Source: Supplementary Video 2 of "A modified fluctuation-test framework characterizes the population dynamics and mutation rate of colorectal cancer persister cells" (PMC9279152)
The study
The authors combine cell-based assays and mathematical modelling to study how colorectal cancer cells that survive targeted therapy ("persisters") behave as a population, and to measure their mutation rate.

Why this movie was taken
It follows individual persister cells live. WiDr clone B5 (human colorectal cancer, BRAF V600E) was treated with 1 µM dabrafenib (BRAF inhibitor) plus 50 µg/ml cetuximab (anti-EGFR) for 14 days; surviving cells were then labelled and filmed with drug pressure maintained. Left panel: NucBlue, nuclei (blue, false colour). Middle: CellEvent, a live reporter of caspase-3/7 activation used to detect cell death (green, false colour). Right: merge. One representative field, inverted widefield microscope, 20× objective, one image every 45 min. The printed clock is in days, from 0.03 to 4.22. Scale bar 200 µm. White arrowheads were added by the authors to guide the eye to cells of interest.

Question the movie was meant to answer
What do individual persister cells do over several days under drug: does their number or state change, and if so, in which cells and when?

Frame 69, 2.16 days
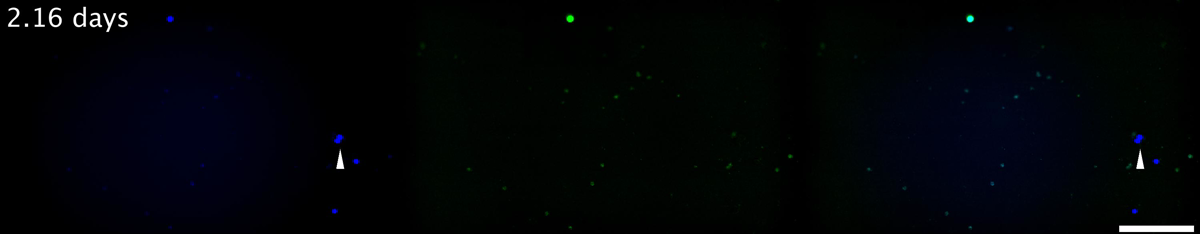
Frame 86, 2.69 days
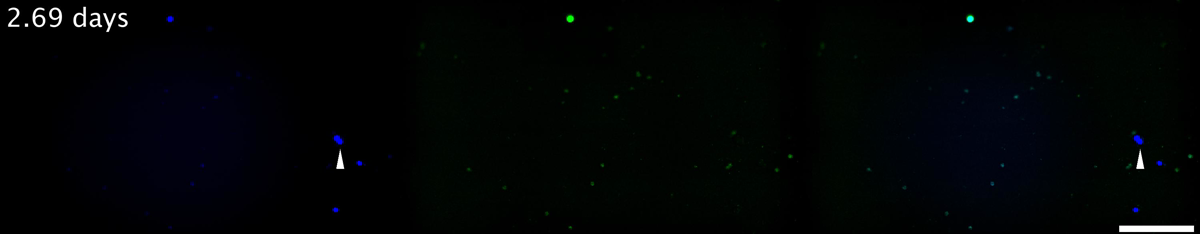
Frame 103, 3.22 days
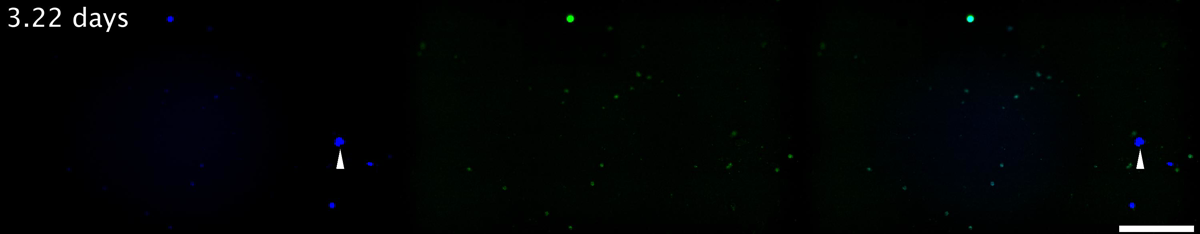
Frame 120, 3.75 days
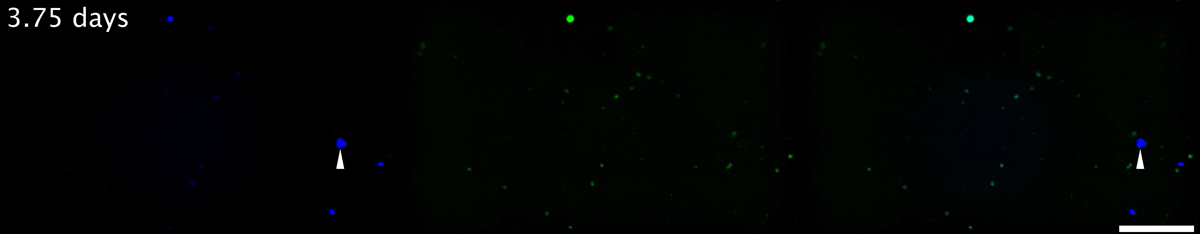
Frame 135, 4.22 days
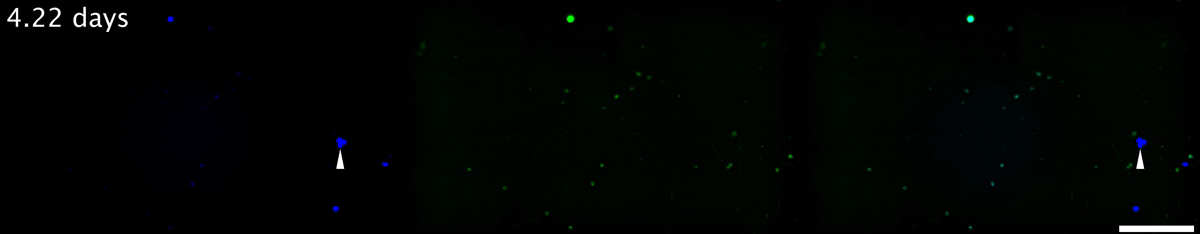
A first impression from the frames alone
A persister probably divides under drug near 3.0 days, after almost three days without any mitosis. Seen: two nuclei turn slowly together until about 2.88 days, enlarge, merge into one wide NucBlue mass around 3.00-3.03 days, then tighten into a three-lobed cluster. The earlier turns never changed the number of lobes or the stained area like this. Caspase-3/7 stays silent, which argues against apoptotic collapse. Known: BRAF plus EGFR blockade restrains ERK-driven cycling. Inference: one cell of the pair escaped arrest and completed mitosis while drug was present. If the two were already sisters, the cycle time here exceeds three days. This event answers the film's question most directly, but no plate or separating chromosomes are resolved at 45 min per image.

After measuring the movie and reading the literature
Authors' arrowed cell division in drugged cancer cells
Around day three of filming under drug, one touching pair of surviving colon cancer nuclei becomes a lasting three-part cluster with no death signal, most likely because one cell divided, which is the kind of event the authors' arrow was placed to mark.

What cannot be tested comes first: nuclei here are about five pixels wide and clipped, so neither separating chromosomes, cytokinesis nor DNA content can be measured. Division is inferred from one pair and one event.

The arrowed pair of nuclei in this WiDr B5 film turns slowly as two lobes for almost three days. Between frames 93 and 98, about 2.9 to 3.06 days, it moves in a burst (up to 1.9 px per frame against a median of 0.27), shows a short transverse lower lobe, becomes one wide bright mass, and tightens. An intensity-based count gives two lobes in 89 of 91 earlier frames and three in 37 of 37 frames from 99. There is no caspase burst, while the dead cell at the top reports strongly.

Some measurements went the other way. A shape-only count calls the late cluster one lobe in 37 of 37 frames, though it already miscalled 14 of 31 frames at 61-91. A lone neighbouring nucleus gives the same width step, x1.31, and a larger area step; its change reverses, whereas the pair's lasts. Area and dye signal were already drifting up.

The simplest reading is that one cell of the pair divided in drug. One WiDr B7 pair, not arrowed, follows the same order and ends with four lobes in 12 of 12 frames. At the DiFi B3 and B6 arrows I see splitting by eye only. Nuclear lobing or mitosis without cytokinesis is not excluded. Why the cell divided, and any role of ERK, is untested.

The event is not new. The legend says the arrows identify cell division events, and the text reports divisions in all clones while most persisters did not replicate. Extended Data Fig. 3 shows a resolved division, EdU labelling below 1% in WiDr B5, and net growth near zero. Rebuttal Figure 2b shows a division among touching nuclei with a blurred mass followed by a lobed cluster, clone not stated. The nearest outside paper I opened tracks melanoma cells that re-enter the cycle in dabrafenib with long quiet periods (PMC7979728).

What is left is a time stamp and a conditional bound: if the two nuclei were sisters, one waited at least 2.9 days. Sisterhood is unknown. The observation holds and the interpretation is well supported, but it is what the film was published to show, so interest is low.

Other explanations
1. Two nuclei overlapping, turning or changing focus (about 5%): for - poor resolution, earlier rotations, equal transient swelling of a lone nucleus. Against - earlier rotations gave three lobes in only 2 of 91 frames, then 37 of 37 after.
2. A nucleus becoming lobed, or mitosis without cytokinesis (about 6%): for - no membrane marker, lobes stay touching, shape-only count fails. Against - abrupt motion and bright compact stage. Not excluded.
3. A third cell arriving (about 1%): none approaches; the neighbour moves away.
4. Apoptotic break-up (about 1%): no CellEvent burst; cluster lasts over a day.
5. Display artefact (below 1%): the dead control nucleus has no matching step and no frames repeat.

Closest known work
PMC9279152 (opened, source): same movie and event class, marked as division; time and lobe sequence not stated in the passages read.
PMC7979728 (opened, passages): BRAF-inhibitor-treated melanoma cells tracked with a CDK2 sensor; some re-enter the cycle after drug-induced quiescence, mitoses followed to 12 days with long quiet periods. Same: sporadic division in dabrafenib. Differs: melanoma, single drug, drug-naive start, many cells, cycle reporter.
Oren 2021 (cycling persisters): seen only as a reference in search hits, not opened.
Left as new: only the clock time of this event and a conditional lower bound on the interval.

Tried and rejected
Step size in area, intensity or width as stand-alone proof: rejected, lone nuclei match it. Shape-only lobe counting: failed on the late cluster, and already called one lobe in some two-lobed frames. DNA per lobe: not measurable in clipped 8-bit video. Automatic reading of the DiFi arrows: crowded, by eye only. Gain, repeated-frame and arriving-cell artefacts: not supported. Search for ERK pulses in drug-adapted cells: no closer hit.

